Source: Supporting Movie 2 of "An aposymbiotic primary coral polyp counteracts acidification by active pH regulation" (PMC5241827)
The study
The authors settle larvae of the coral Acropora digitifera, without symbiotic algae, in glass-based dishes and image living primary polyps from below by confocal microscopy. They follow pH in the subcalicoblastic medium (SCM), the extracellular fluid between tissue and substrate where skeleton forms, when the surrounding seawater is acidified.

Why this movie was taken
HCl-acidified seawater (pH 7.0-7.2) carrying the pH dye HPTS and Alexa Fluor 568 was added 4 min after recording began. This movie shows only the Alexa Fluor 568 channel (red), a 10,000 MW anionic dye that cannot pass through cell membranes; it labels the added seawater and does not report pH. One polyp, 14-18 h after metamorphosis when placed for imaging, single panel, 10x objective, one image per minute. The printed clock runs from 0:05:00 to 2:01:00 (h:min:s), so the clip starts after the addition. Scale bar 100 µm.

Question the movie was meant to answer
Where is the dye found in and around the polyp over time, and does it reach the SCM?

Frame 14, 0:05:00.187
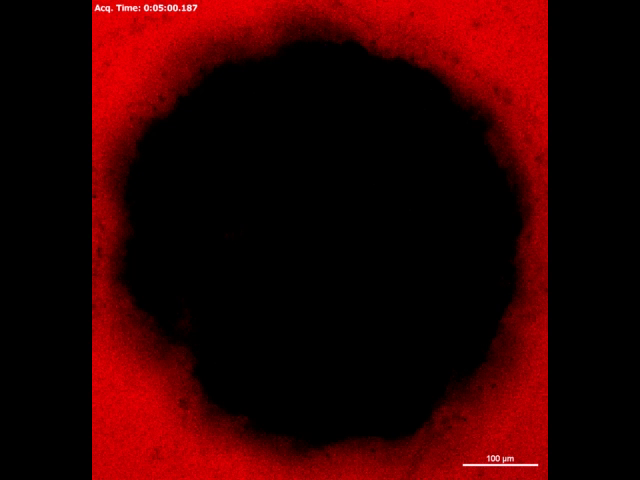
A newly settled *Acropora digitifera* polyp, about half a millimetre across, sits with its base against the glass, and we look up through that base. Nearest to us should be the SCM, a thin film of fluid where aragonite forms. Above it lie the calicoblastic ectoderm, mesoglea and aboral gastroderm, then the coelenteron, which opens to seawater through the mouth on the far side. In corals generally, calicoblastic cells supply calcium and carbon to the SCM and remove protons, keeping its pH above that of seawater, while septate junctions between cells restrict leakage.

The experiment asks how open this compartment is to acidified seawater. Because Alexa Fluor 568 cannot cross membranes, any that arrives in the SCM must have travelled between cells, in vesicles, or beneath the polyp's edge. Swallowed dye could first fill the coelenteron.

About one minute after addition, the polyp still excludes the dye. Labelled seawater surrounds it, yet the base is almost entirely dark, so no fast, open channel runs under the margin. The one exception is a faint patch just inside an indentation of the lower-left margin, dark before the addition and now a few per cent as bright as seawater; it is probably a thin wedge of seawater under the edge. A still fainter speck left of the centre was there before any dye, so it is weak tissue fluorescence. The soft dimming around the rim probably comes from the body wall overhanging the glass, and dye higher in the body could lie outside the focal plane.

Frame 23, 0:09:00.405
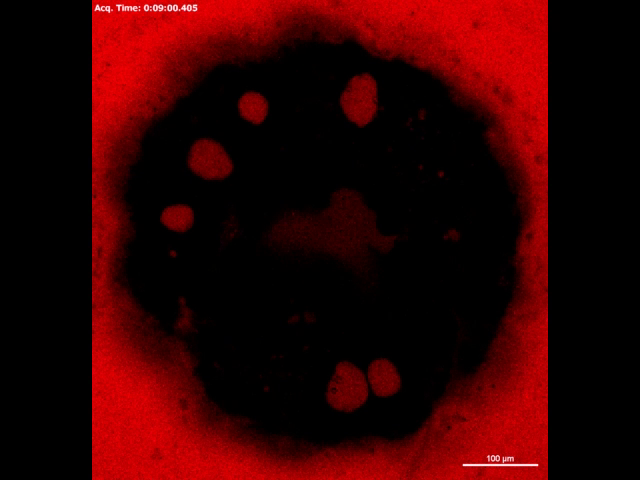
Labelled seawater is now entering separate fluid pockets at the polyp's base, most likely pockets of SCM pooled between calicoblastic cells and glass. The SCM thus looks less like the continuous film I described at first. Peripheral pockets start to fill by 6 min, six are obvious by 7 min, and all brighten in place through 9 min while staying dimmer than outside seawater. Size does not set the order: two small upper-left pockets and the large two-lobed upper one lead, while the largest upper-left pocket and both lower ones, including a small one, lag. Local leakiness of the cell sheet or pocket depth probably matters more than pocket area.

Free diffusion would cross such distances in seconds, so filling over minutes suggests a restricted route. Leakage between cells is probable: no dye channel runs in from the rim, and the surrounding tissue stays dark. In another coral, live imaging showed dextran passing between aboral cells into the calcifying fluid, after it had first entered the coelenteron (PMC7032929). Vesicular delivery is not excluded, though it would have to be rapid. Dark specks in two pockets may be early crystals.

The central area appears only around 8 min, fainter and blurrier; it could be slower-filling SCM or coelenteron fluid above the focal plane.

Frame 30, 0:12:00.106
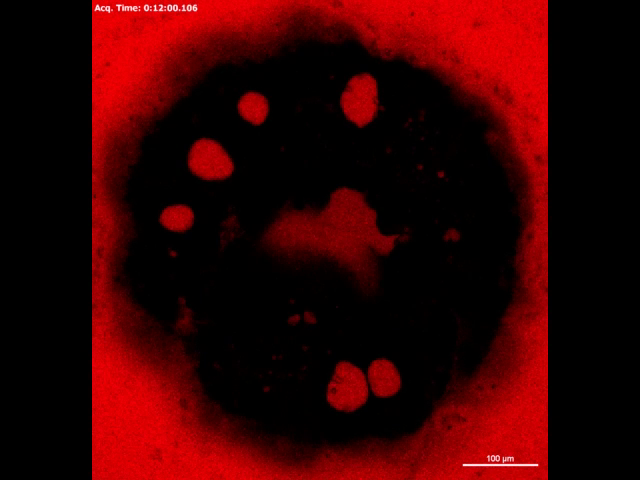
The seawater dye keeps leaking into the polyp's basal fluid, and the pockets are converging on a common level. All six peripheral pockets brighten minute by minute. The largest upper-left pocket, among the slowest at first, has caught up with the early leaders, while the two lower pockets still trail, as expected if each equilibrates with the same outside source through its own stretch of leaky sheet. Their outlines barely change, so dye is probably exchanging by diffusion without much net fluid entry; bulk inflow balanced by outflow is still possible. They remain dimmer than the seawater.

The central region brightens strongly but still lags, so this visible pool was probably not the source for the pockets. Its crisp scalloped border along one side suggests that part lies in focus near the glass, favouring SCM there; the blurred side may be fluid at another depth, and coelenteron is not excluded.

The surrounding tissue stays dark, so there is no widespread dye uptake by cells. Persistent dark specks in a lower pocket fit solid material, possibly crystals.

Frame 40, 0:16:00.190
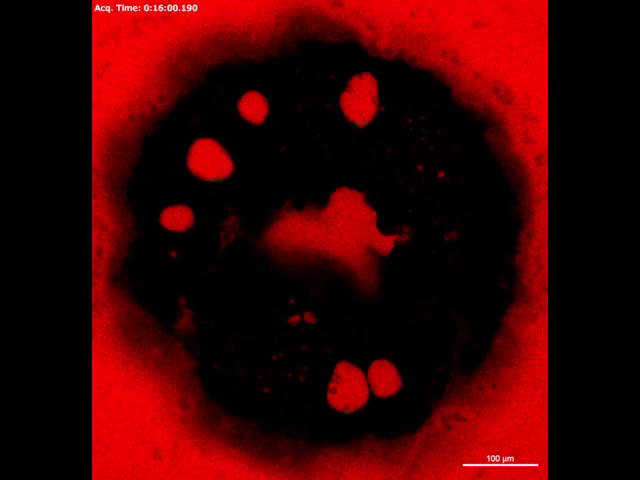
The polyp's basal fluid keeps exchanging with the labelled seawater and is now approaching the outside dye level. All the peripheral pockets brighten through 16 min, while the central region gains strongly and closes much of its gap with them, as expected for a larger or less accessible space fed by the same slow leak. One of the larger pockets now looks brighter than the smaller ones that led. Those may simply be shallower, filling less of the optical section, so small remaining differences need not mean different concentrations.

Pocket outlines hold steady and the cells between them stay dark, which still favours passage between cells over bulk inflow or widespread uptake. A route that admits a 10,000 MW molecule should also admit much smaller ions, so calicoblastic cells probably have to regulate SCM pH against a continuous leak; this dye cannot show whether they succeed. The dark specks in the lower pocket remain in place, consistent with attached crystals.

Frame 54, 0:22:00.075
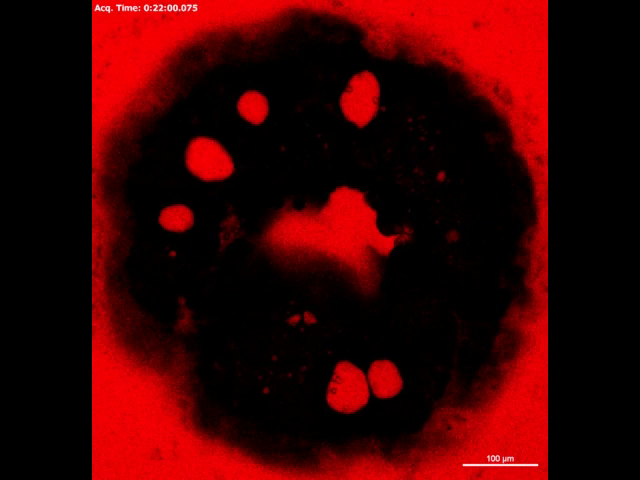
The polyp's basal fluid has come close to equilibrium with the labelled seawater, and the animal now also changes shape. The central region gains most and is nearly as bright as the pockets in its sharp part, while the pockets rise only slightly, as expected when the dye gradient driving the leak runs down. Display brightness is near its ceiling, so exact equality with seawater cannot be judged.

The body margin begins to move outward by about 21 min and spreads abruptly around much of the rim by 22 min, displacing dye from the plane next to the glass. The polyp is probably relaxing or flattening its body wall; the speed argues against growth. The pockets stay in place and swell at most slightly, so the base remains anchored, and the spread brings no visible surge of dye into them. Since the pockets had largely filled beforehand, this movement was not needed for entry. Specks persist in the lower pocket; the tissue between pockets still excludes most dye.

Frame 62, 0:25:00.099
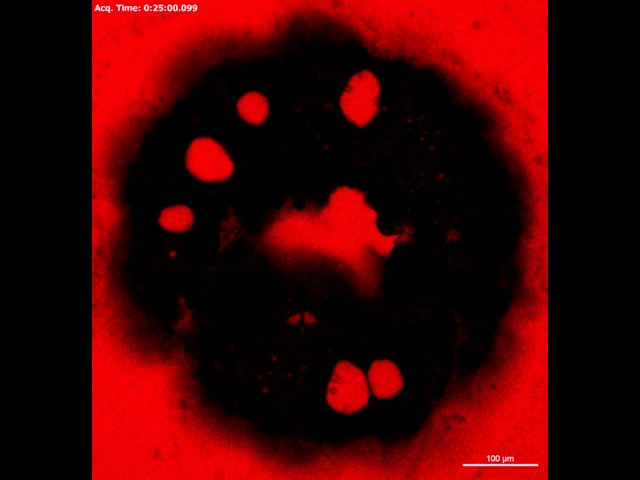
The polyp now pulls its flared margin back, so the spreading was a reversible movement of the body wall. The edge reaches furthest at about 23 min, withdraws around much of the rim by 24 min and stays drawn in at 25 min, letting labelled seawater back into the plane it had occupied. This rules out growth as the main cause and fits contraction of epitheliomuscular cells after a relaxation, although a shift in body fluid could contribute. Whether acid prompted it cannot be told from one movement.

The basal fluid barely responds: pockets keep their positions, outlines and near-plateau brightness through both spread and withdrawal. The movement therefore neither pumps visible dye in nor flushes it out, though near equilibrium a modest exchange of fluid would be hard to see. No dye path opens from the rim, so leakage between cells remains the likelier route. Dark specks persist in the lower pocket and along the edges of an upper one, as small crystals might.

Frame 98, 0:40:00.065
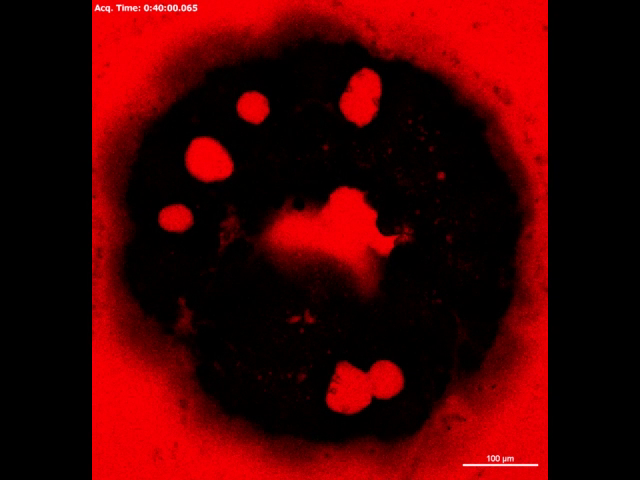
The basal fluid stays near its plateau, but the tissue that shapes it is being remodelled: the two neighbouring lower pockets, separated at 25 min by a thin dark partition, are joined by a bridge of labelled fluid at 40 min. The change develops after about 32 min, as the partition gives way where the pockets nearly touched. Calicoblastic cells probably lifted off the glass or drew apart there, letting two SCM pools become continuous. Both already held similar dye levels, so no brightness shift marks the joining, and the rest of each outline is largely kept. Pocket boundaries are thus movable cell contacts rather than fixed walls.

The polyp's basal edge becomes crisper, with a broad half-dim zone beyond it, probably body wall raised above the glass with seawater beneath. Still no dye path links rim to pockets. One tiny labelled spot near the margin disappears by 35 min while another inside brightens, perhaps small SCM pockets or vesicles. Edge specks persist in the lower and upper pockets, compatible with crystals.

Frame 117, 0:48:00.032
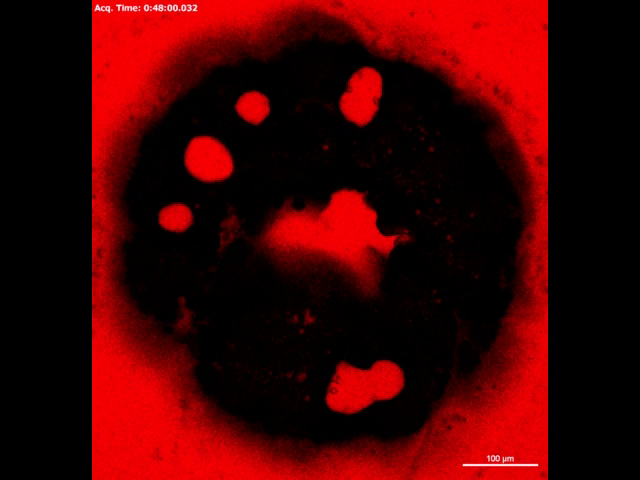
The polyp's base continues the remodelling seen at 40 min: the bridge between the two lower SCM pockets widens steadily, from about 29 to 39 µm, and its lower notch smooths out, leaving one lobed pool by 48 min. The far ends of both pockets barely move, so calicoblastic cells are probably retracting or peeling from the glass mainly at the former partition, perhaps under tension in the sheet. Pressure from the fluid could also contribute: the largest upper-left pool has widened too, its area rising about 5% in these eight minutes.

All pools stay near their plateau, so the leak now brings little visible net change, although exchange may continue. The tiny labelled spot inside the margin dims and is gone by 44 min. Bleaching alone is unlikely because its neighbours persist; a small pocket may have closed, or a vesicle emptied or left the focal plane.

The clearest particle in the lower pool keeps the dark-rimmed ring form it has had since filling made it visible, and those at the edge of the upper pool stay in place, suggesting attached crystals. Whether they are growing cannot be judged.

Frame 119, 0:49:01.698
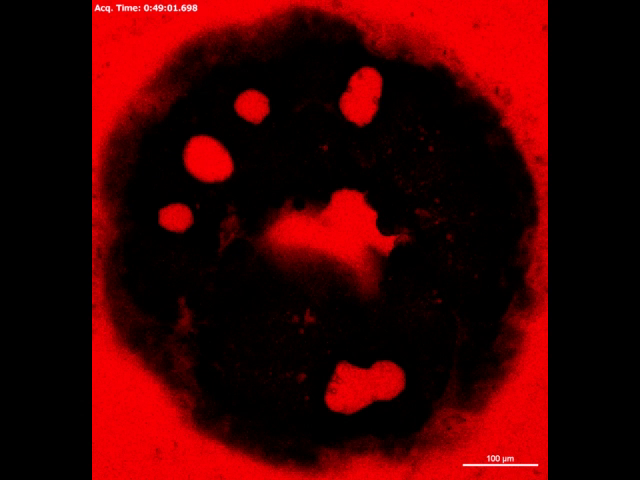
The polyp flares its body wall again: within one minute the dark contact zone around its base advances by roughly 10-20 µm on most flanks and about 30 µm at the lower left. The faint outer limit of the skirt hardly moves while its inner part darkens. The overhanging wall has therefore mostly come down toward the glass, squeezing out labelled seawater, rather than spreading beyond its earlier reach; light from outside the focal plane could add to the remaining signal. This second flare, about 27 minutes after the first, suggests recurring muscular relaxation and contraction, although two episodes cannot establish a rhythm or link it to acid. The inner edge stays traceable, so the attached base has probably not advanced.

The SCM pools keep their brightness, and their outlines shift by only a micrometre or two, perhaps as the wall gently pulls on the calicoblastic sheet. No visible dye path opens to them from the rim. In the same minute, however, a small labelled spot right of the central region smears into a short streak, as if a tiny pocket were squeezed and its dye spread between or beneath the cells. The rings in the lower pool look fainter, more likely from a slight focus change than dissolution.

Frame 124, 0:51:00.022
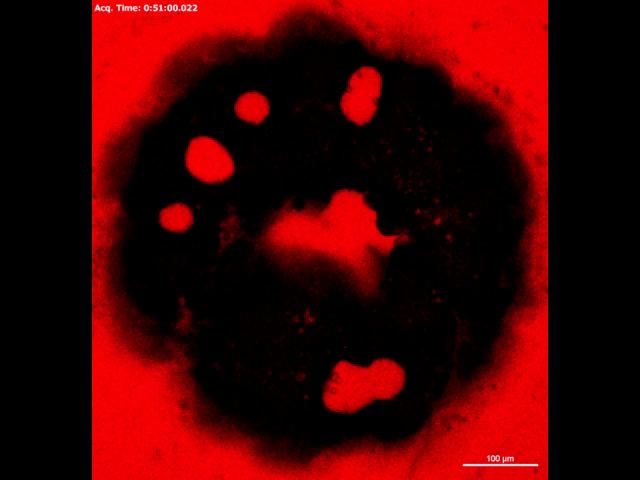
The polyp draws its flared body wall back in, so the second flare is also reversible. Withdrawal has begun by 50 min and goes further by 51 min, but unevenly: the dark zone at the lower-left flank retreats by about 25 µm and forms a sharp notch, while the upper-left wall stays partly flared, leaving a lobed outline. Local contraction of epitheliomuscular cells could produce this. In other coral polyps, mesenteries divide the body wall into sectors, so the indentations may mark their attachments, although none can be identified here. Labelled seawater refills the vacated space, and the attached base inside the notch has barely moved.

The SCM pools keep their plateau brightness, but the lower pool broadens by about 5% in area as the wall withdraws: its left end moves outward by some 2-3 µm and its inner edge shifts toward the polyp's centre by a similar amount, consistent with the moving wall tugging the basal tissue. Even where seawater comes closest, no dye path reaches a pool. Right of the central region, the labelled streak fans out into a faint cloud that peaks at 50 min and begins to fade, so a small pocket has probably leaked locally. The rings in the lower pool are distinct again, supporting a small focus change rather than dissolution as the reason they looked faint at 49 min.

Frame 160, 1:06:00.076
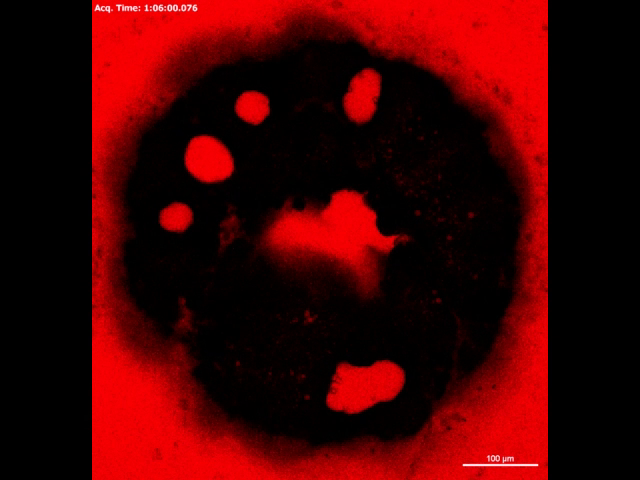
The polyp's body wall settles while the calicoblastic sheet keeps reshaping the SCM pools. The lower-left notch smooths away by 53-56 min and the attached base becomes easier to trace inside a dim skirt, consistent with relaxed wall raised over a seawater film.

In the lower pool the displacement caused by the flare recoils by about 53 min, its outer end returning inward by roughly 4 µm. The former waist meanwhile broadens to about 47 µm, and the tissue edge beside the ring-like particles closes up to them, ending 2-3 µm further in than before the flare. The rings stay put, which supports attachment to the glass, as expected of crystals. As fluid fills the pool's lower notch it also exposes another dark particle there from about 55-58 min; it could have been covered by tissue or be newly formed. The upper two-lobed pool shrinks by about 15% and becomes more oval, while the largest upper-left pool widens. Cells are probably re-spreading in some places and peeling in others; tension rounding the pools could contribute.

All pools hold their plateau brightness despite these changes, as expected if they remain near equilibrium with seawater. The labelled cloud right of the central region fades over about ten minutes without reaching any pool, so dye released by a small pocket probably dispersed between the cells or was taken up.

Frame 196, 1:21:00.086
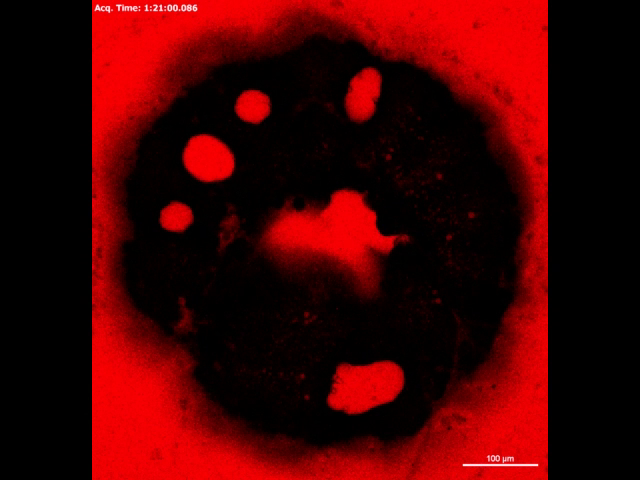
The polyp enters a quiet phase: the SCM pools hold their plateau, while the calicoblastic sheet makes slow adjustments around them. In the merged lower pool, the notches left by the old partition flatten further, so its outline becomes more rounded, as expected if cell contacts are relaxing under sheet tension. The largest upper-left pool keeps enlarging, by about 6% in area, probably through slight peeling of cells from the glass as fluid is added. Its brightness does not fall, so whatever enters carries dye or mixes quickly. The ring-like particles stay in place in the lower pool, still consistent with attached crystals; growth cannot be resolved.

The body wall shows no third broad flare around 1:16, when a 27-minute rhythm would have predicted one, which weakens the idea of a regular cycle. The dim skirt persists with only minor shifts.

Most tissue still excludes dye after more than an hour, but fine labelled specks are becoming more numerous, with roughly a third more countable on the right side than 15 minutes ago. Individual spots still come and go. A slow rise fits gradual endocytosis: in another coral, calicoblastic cells take up dextran in vesicles after it has passed between cells (PMC7032929). Tiny pockets or movement through focus could account for some.

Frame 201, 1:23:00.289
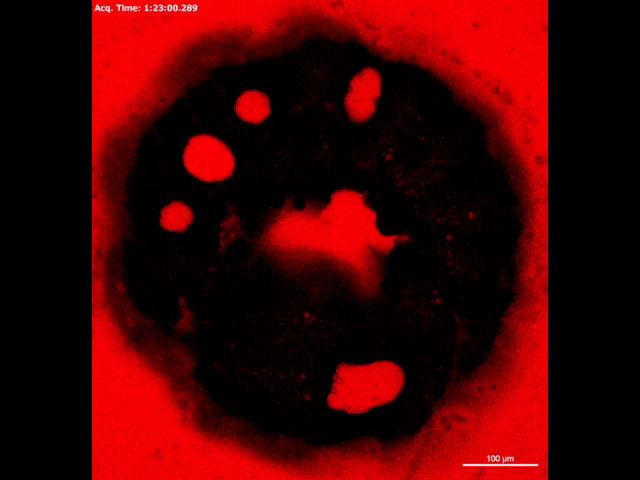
The polyp begins a third flare of its body wall, ending the quiet phase. A slight spread along the upper-left rim by 1:22 is followed within a minute by a larger change on the left and lower-left flanks, where the dark zone advances by up to about 20 µm beneath the skirt, while the right side does not move. This one-sided start supports local muscular control of wall sectors, probably relaxation of epitheliomuscular cells, though a shift of coelenteron fluid could help push the wall down and out. It starts about 34 minutes after the second flare, which followed the first by 27, so the movement recurs but at uneven intervals; a link to acid remains untested.

The attached base, including its lower-left indentation, stays where it was beneath the dim skirt, so the wall is settling over the glass without carrying the basal attachment with it. The SCM pools hold their plateau and shapes, and no dye path opens to them, again separating wall movement from SCM filling.

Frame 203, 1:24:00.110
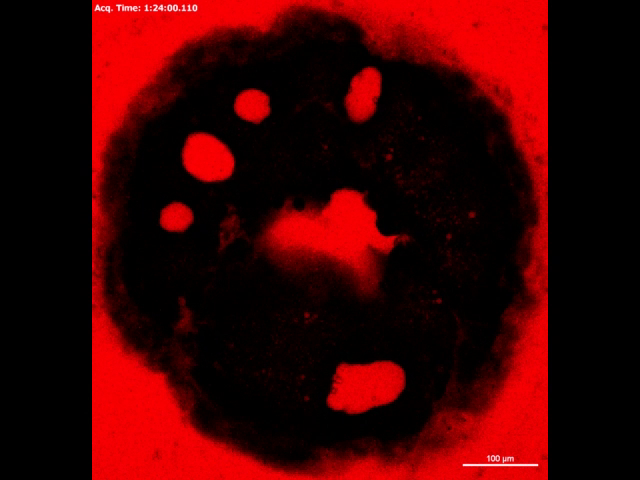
The polyp's third flare spreads around the whole body wall, so my description of it as one-sided was premature: the right, upper-right and upper flanks, nearly still at 1:23, follow the left within a minute, advancing by roughly 10-20 µm. Staggered relaxation of epitheliomuscular cells in different wall sectors would produce this order, and coelenteron fluid shifting beneath the wall could help. Notches separate broad lobes of the margin, which also suggests sectors moving semi-independently.

The skirt darkens as its outer edge sharpens without moving further out, so the wall has probably settled closer to the glass, squeezing out much of the seawater film.

The SCM pools hold their plateau. The two upper-left pools next to the margin bulge toward it by about 1.5-3 µm, perhaps because the settling wall gently pulls on the calicoblastic sheet. The lower pool instead broadens slightly sideways, and the smallest left pool hardly responds, so any pull is uneven. Rings in the lower and upper pools look crisper in the same places, more likely from a slight focus change than crystal growth. Still no dye path opens from the rim.

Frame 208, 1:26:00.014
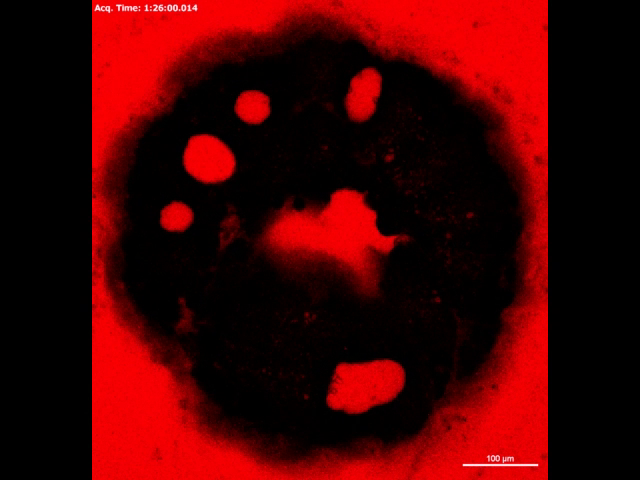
The polyp ends its third flare by lifting and then drawing in its body wall, so all three flares seen so far are reversible. By 1:25 the lower-left margin has moved little, but the skirt beneath it brightens and its outer edge blurs, suggesting that the wall rises off the glass and lets labelled seawater back under. By 1:26 the margin retreats along the left and lower-left flanks, while the upper-left wall stays partly spread. Contraction of epitheliomuscular cells in separate wall sectors probably drives this, though shifting coelenteron fluid could contribute.

The attached base keeps its lower-left indentation. A faint dye patch just inside it, perhaps a thin fluid film beneath the cells, keeps its shape and does not extend toward any pool.

The upper-left SCM pools shift back inward by about 2 µm, as expected if the wall's gentle pull on the calicoblastic sheet has eased. The pools stay near their plateau, so this cycle again neither visibly fills nor flushes them.

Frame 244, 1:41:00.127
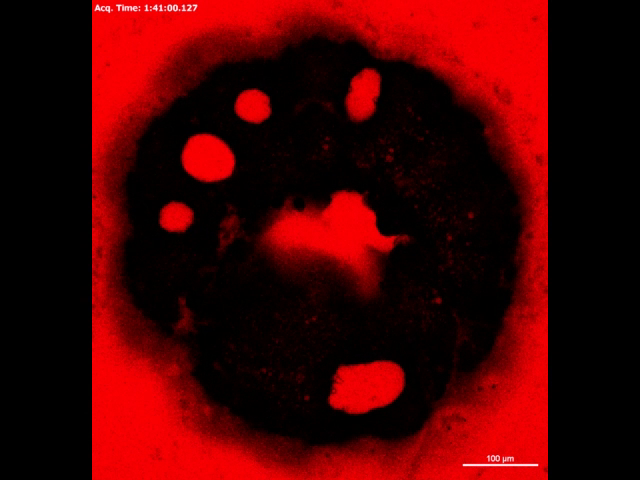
The polyp recovers from its third flare and stays quiet, with its body wall held off the glass. Through 1:28-1:33 the skirt brightens and its outer edge blurs, most clearly along the lower-left flank, so labelled seawater probably refills the space under the raised wall. The attached base becomes crisply outlined and keeps its indentation. No fourth flare appears, but previous spacings of 27 and 34 minutes would not predict one yet.

The SCM pools hold their plateau while the calicoblastic sheet adjusts slightly. The upper-left pools enlarge outward by about 2 µm, and the outer end of the lower pool creeps inward by a few micrometres. Because the wall is no longer spreading, slow cell re-spreading or relaxation could explain these shifts better than wall pull. Ring-like particles stay in the lower pool, consistent with attached crystals; growth cannot be resolved.

The faint patch inside the indentation persists without extending toward a pool, so even this dye near the rim shows no visible route beneath the edge. Most tissue still excludes dye, yet fine labelled specks keep accumulating, most clearly between the central region and the right flank and around a new pair of brighter spots above it. The slow build-up favours dye being taken into vesicles or tiny pockets over spots merely drifting through focus.

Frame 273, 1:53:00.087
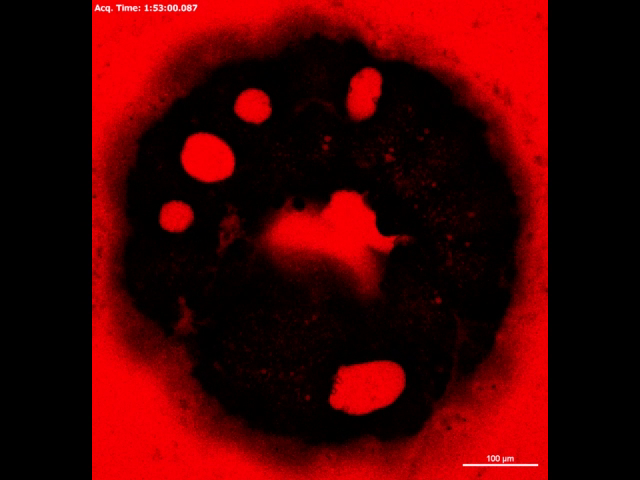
The polyp remains quiet: its body wall stays raised over a seawater film, and the upper-right sector makes only a small adjustment. From about 1:49 the dim skirt there broadens slightly, probably because the wall relaxes a little or settles nearer the glass, while the attached base beneath keeps its outline. No broad fourth flare appears, but only 30 minutes have passed since the third began, within the earlier spacings.

The SCM pools hold their plateau, and their edges shift by no more than about 2 µm. These small shifts are mostly outward, however: the upper-left and left pools each gain roughly 3-6% in area, so the calicoblastic sheet is still giving way slowly around them rather than having come to rest. Ring-like particles stay along the lower pool's inner edge, still consistent with attached crystals.

Among the tiny labelled spots, one right of the central region dims while others between it and the upper two-lobed pool brighten. Fine specks are again slightly more numerous, consistent with slow uptake into vesicles or small pockets, although slight movement through focus could contribute. Most of the tissue remains nearly dark, and the faint patch in the lower-left indentation still does not extend toward a pool.

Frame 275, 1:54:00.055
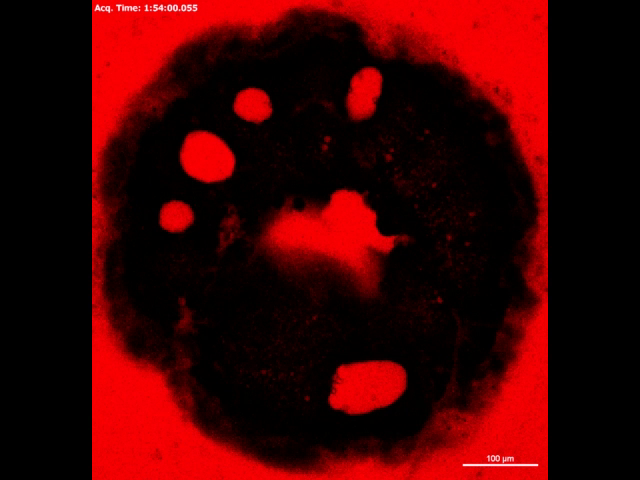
The polyp flares its body wall a fourth time, within one minute and around nearly the whole rim, its dark zone advancing by roughly 10-27 µm. The first three spacings are now about 27, 34 and 31 minutes, so I was too quick to doubt recurrence: a loose half-hour rhythm of muscular relaxation and contraction is plausible, though four episodes, with no visible margin before the dye and acid arrived, cannot link it to pH.

The skirt turns almost as dark as the base on the right flank, where the two can no longer be separated, so the wall there has probably settled tightly on the glass and squeezed out seawater. Its outer limit sharpens in place, again pointing to lowering of the wall more than spreading. Notches still divide the margin into lobes. The faint patch in the lower-left indentation dims, as a thin fluid film might when pressed.

The SCM pools keep their plateau; the two upper-left pools again bulge toward the margin by about 1.5-2 µm, and the lower pool again broadens sideways instead. That repeats the third flare and strengthens the idea of a gentle, uneven pull on the calicoblastic sheet, without a visible dye path opening.

